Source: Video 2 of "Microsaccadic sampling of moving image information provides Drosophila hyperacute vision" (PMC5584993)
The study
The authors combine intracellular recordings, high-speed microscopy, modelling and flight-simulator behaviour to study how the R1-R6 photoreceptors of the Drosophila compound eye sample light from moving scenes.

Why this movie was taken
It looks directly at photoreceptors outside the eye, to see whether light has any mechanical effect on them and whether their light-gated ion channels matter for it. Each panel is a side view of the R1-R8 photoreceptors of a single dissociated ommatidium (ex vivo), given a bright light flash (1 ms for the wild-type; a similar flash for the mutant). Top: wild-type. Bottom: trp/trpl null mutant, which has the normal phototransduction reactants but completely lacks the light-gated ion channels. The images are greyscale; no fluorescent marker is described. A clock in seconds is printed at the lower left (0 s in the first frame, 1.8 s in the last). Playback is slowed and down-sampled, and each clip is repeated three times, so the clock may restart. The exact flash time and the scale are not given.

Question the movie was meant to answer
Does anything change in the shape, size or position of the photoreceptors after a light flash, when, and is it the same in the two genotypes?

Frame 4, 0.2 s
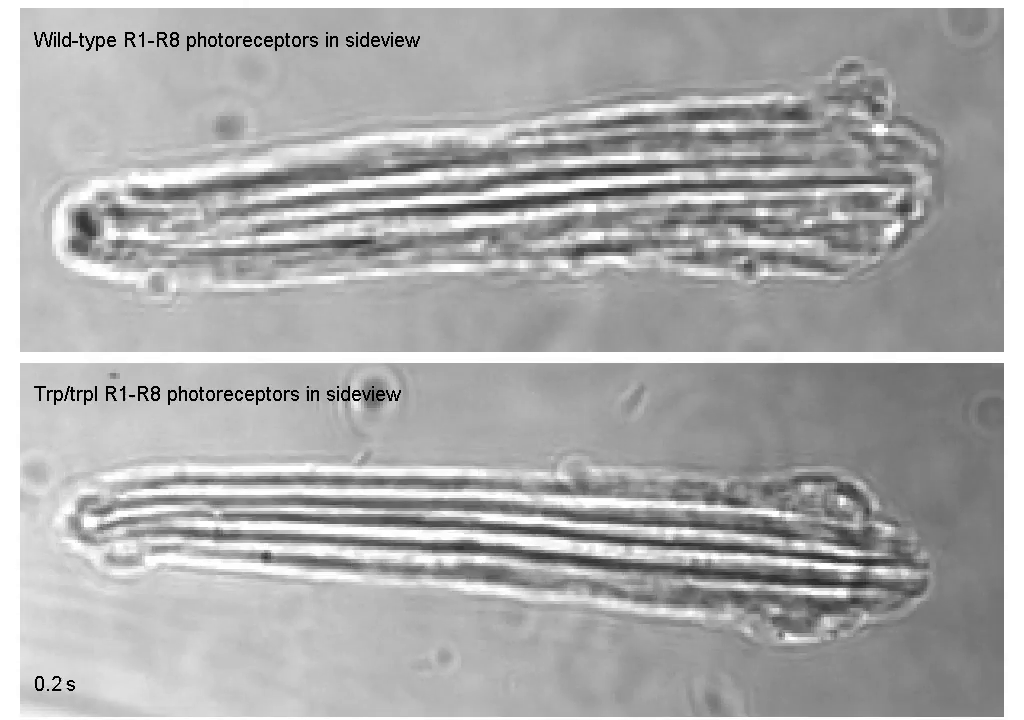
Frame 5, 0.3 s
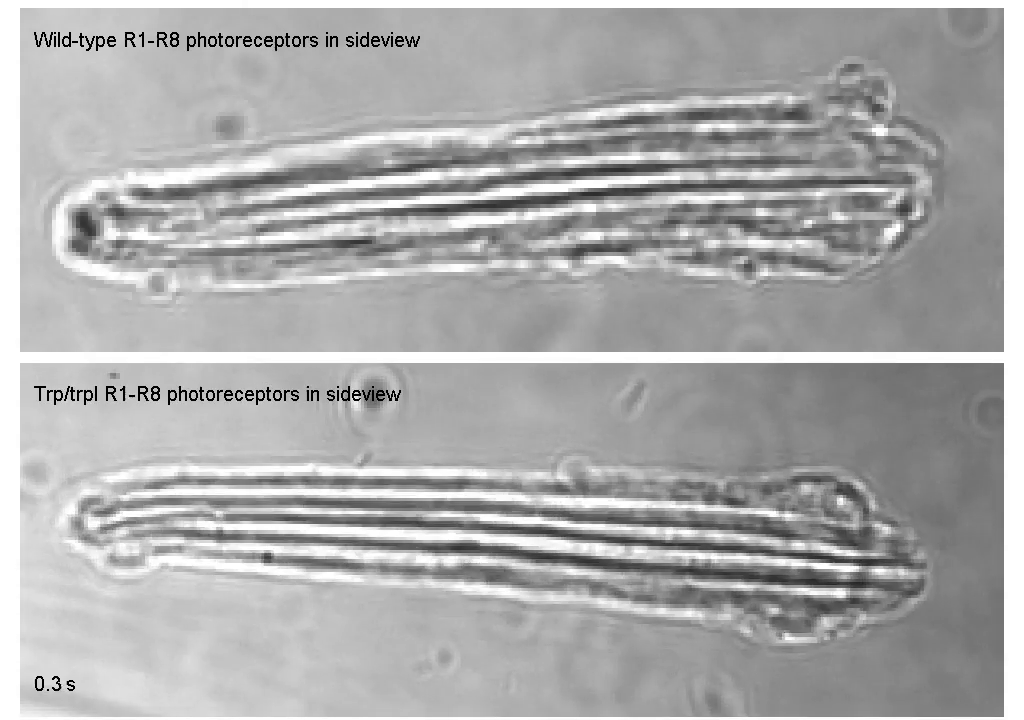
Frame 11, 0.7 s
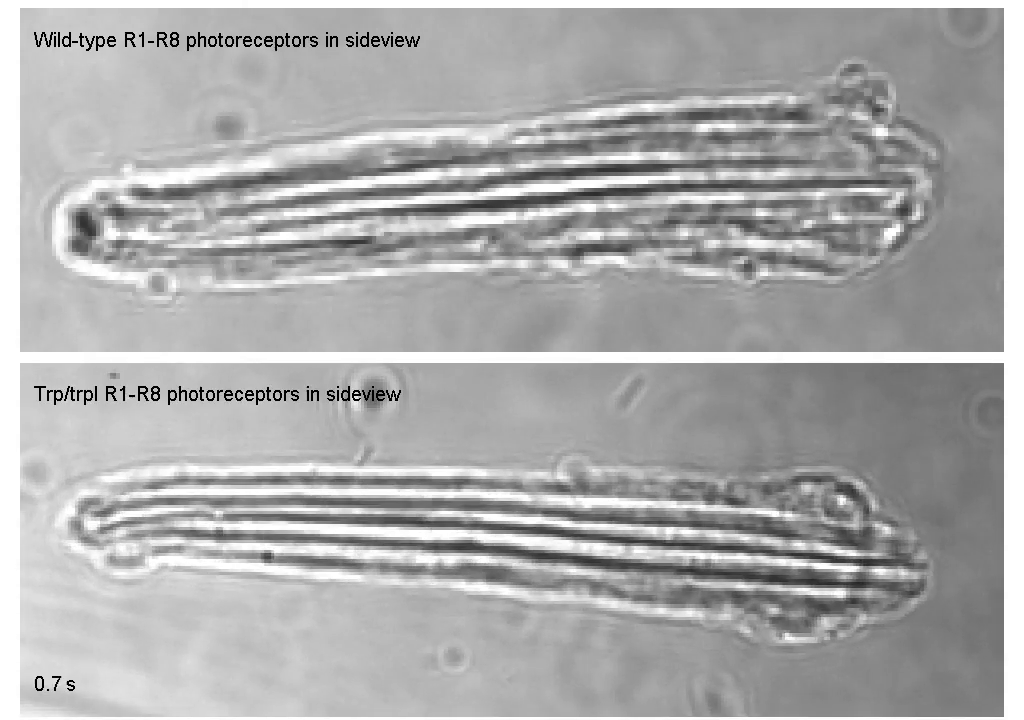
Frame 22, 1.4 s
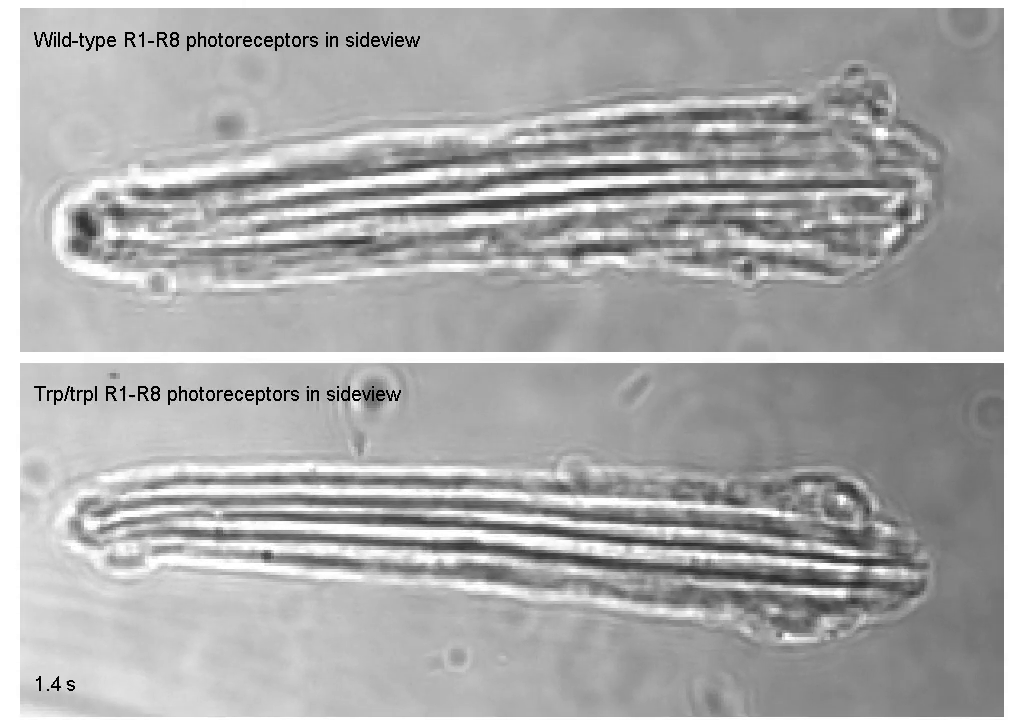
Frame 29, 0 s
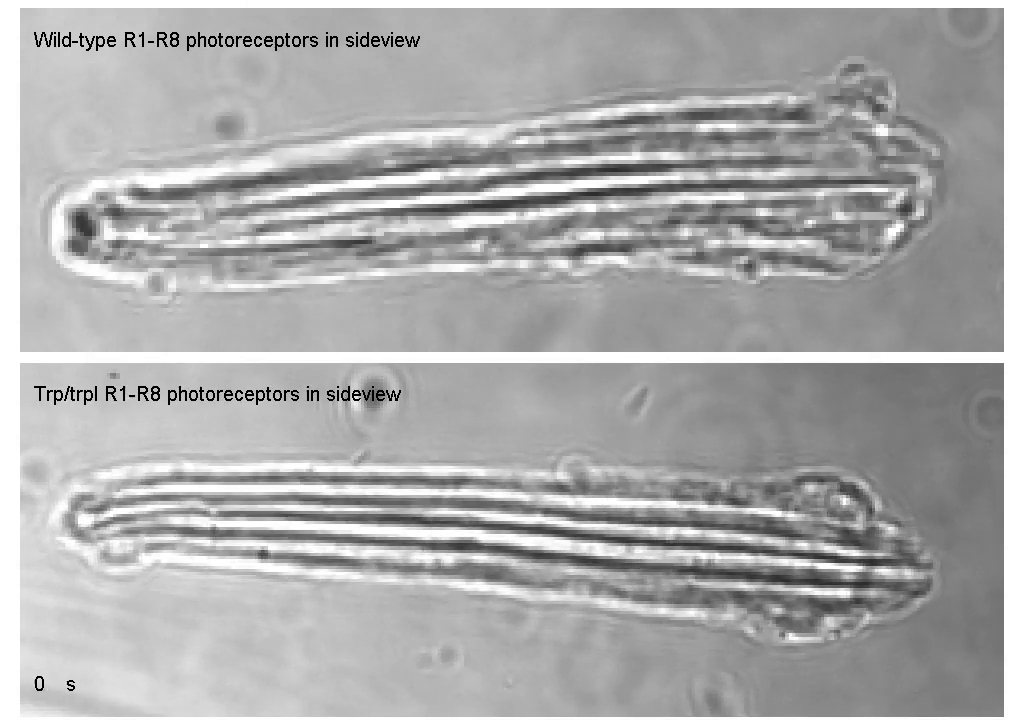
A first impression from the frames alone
The mutant contraction has two parts: a fast partial recoil and a held remainder. Seen in frames: shortening peaks at about 1.7% at 0.4-0.5 s, falls to about 1.4% by 0.7 s and ends near 1.3% at 1.8 s. Both ends, the bleb and the granule slide outward together. Established knowledge: PIP2 resynthesis takes tens of seconds, too slow for this recoil. Inference: an elastic or fast-decaying pull may lie on top of a longer-lasting change in microvillar membrane. The wild-type bundle shows no recoil above measurement variation, so the fast part may appear only with large contractions or may be missed by sampling.

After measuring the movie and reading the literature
Channel-less mutant photoreceptors spring partly back, then hold
After one flash, one isolated bundle of fly light-sensing cells that lack their light-gated channels shortened by about 1.7%, regained roughly 30% of that, mostly within about half a second, and then stayed about 1.2% short to the end of the 1.8 s clip; the same paper plots similar partial returns in intact eyes.

What cannot be settled comes first. The movie holds one mutant bundle, one flash and one wild-type bundle, at 10 samples per second for 1.8 s. It has no dark control, no second flash and no measurement of chemistry or stiffness.

An isolated ommatidium from a trp/trpl fly, which lacks its light-gated channels, shortens after a flash. The first reader claimed that it then partly springs back and holds. In this bundle (1 of 1) it does. It is unchanged in the bright flash frame at 0.1 s, is 1.70% shorter at 0.4 s, 1.34% at 0.7 s and 1.20% at 1.8 s. Both tips and two internal marks slide outward; tip-to-tip shortening goes from 15.1 to 10.6 px. One decay of roughly 0.2-0.3 s to a held level fits, and a decay back to rest does not. 'Held' means about one second.

Some checks weaken the picture. Upper landmarks recoil by 32% and lower ones by 24%, and fine contrast at the tips changes by up to 17%. Roll, twist or slight defocus therefore probably contributes, though tilt and bending within the image plane account for only 0.013 of the 0.5 points. The isolated wild-type bundle shows no clear length recoil (0 of 1); landmarks that seem to recoil there reflect a sideways swing.

The interpretation is partly supported. PIP2 resynthesis, with a published half-time near 40 s, is too slow for the fast part. That the held part is lost PIP2, or that the fast part is elastic, is untested. Oscillation, reported in the same mutant in vivo, is another possible source.

That recoil belongs only to large contractions or only to the mutant is doubtful. Intact wild-type eyes show it: a 10-trial average falls from about 0.81 to 0.64 um with tau_r about 170 ms, and Video 3 shows repeated partial returns. But among five trp/trpl flies in vivo only one clearly does. A brief wild-type peak may have fallen between samples: the movie's wild-type/mutant ratio is about 0.28 and the paper's bars give 0.49, if scale and cells match.

The figure of this experiment plots maxima only, and it labels the shortest frame about 100 ms after the flash, against about 300 ms by the movie clock. Absolute rates are uncertain.

This is a modest result: a known return phase, seen along the length of one isolated channel-less bundle. The 2012 atomic-force paper was not available and may already contain it; only its first 200 ms or so were seen, redrawn.

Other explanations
1. Roll, twist or out-of-plane tilt as the main cause: about 12%. For: upper/lower recoil 32% against 24%, tip contrast changes, bending grows at 0.4-0.6 s, and the source reports twist. Against: in-plane part only 0.013 points; a 0.5% change by tilt alone needs about 6 degrees, roughly 10 um over 100 um (inference). Out-of-plane tilt has no direct test.
2. Focus or stage drift: about 4%. Background still, ends move oppositely; local tip contrast does change.
3. Encoding or uneven sampling: about 5% for the recoil, more for the sharp 0.6-0.7 s step. All three repeats share the step, and recoil has begun by 0.6 s.
4. Fast chemical component (protons, lipid products, end of PLC activity): open, unmeasured.
5. Recoil only with large contractions or only in the mutant: about 20%. Against: intact wild-type eyes recoil. For: the isolated wild-type bundle does not.
6. Wild-type recoil missed by sampling: about 45%. Contraction is nearly complete by the second sample; sampled wild-type/mutant maximum about 0.28 against 0.49 from the source's bars. Assumes equal scale and the same cells.

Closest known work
Nearest, PMC5584993 (source, opened): partial return to a plateau, exponential-fitted in vivo in wild type and clear in 1 of 5 trp/trpl flies. What is left as new: the same form in the length of 1 isolated trp/trpl bundle, which the paper shows in its movie but does not report or plot in what I could read.
PMC8944591 (opened, passages): trp;trpl photoreceptors contract with 'characteristic oscillations', ascribed to Ca2+ dynamics and/or damping and anchoring. In vivo; an oscillation could also explain an early recoil.
PMC4712823 (opened, passages): PIP2 resynthesis half-time about 40 s. Lipid probes, not mechanics.
PMC8894348 (opened, passages): swift return and axial motion in wild type and spam; no hits for trpl.
Hardie and Franze 2012: not found by search, not opened. Only its AFM trace as redrawn in App. 7 Fig. 4 was seen, over about 200 ms, genotype not stated there. It may already show the later decay.

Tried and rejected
A point-grid tracker returned nothing (probably timed out); a profile fit crashed on empty bins. Middle-third strain is too noisy. Free-rod tracking failed past 0.5 s and debris centroids were unreliable, so there is no independent clock check. Apparent wild-type recoil in upper landmarks was rejected because lower landmarks move the other way. Two-exponential fits add nothing over one decay plus a hold. My first statement that upper and lower mutant landmarks agree and that focus is stable was narrowed after a check: 32% against 24%, with contrast changes at the tips.

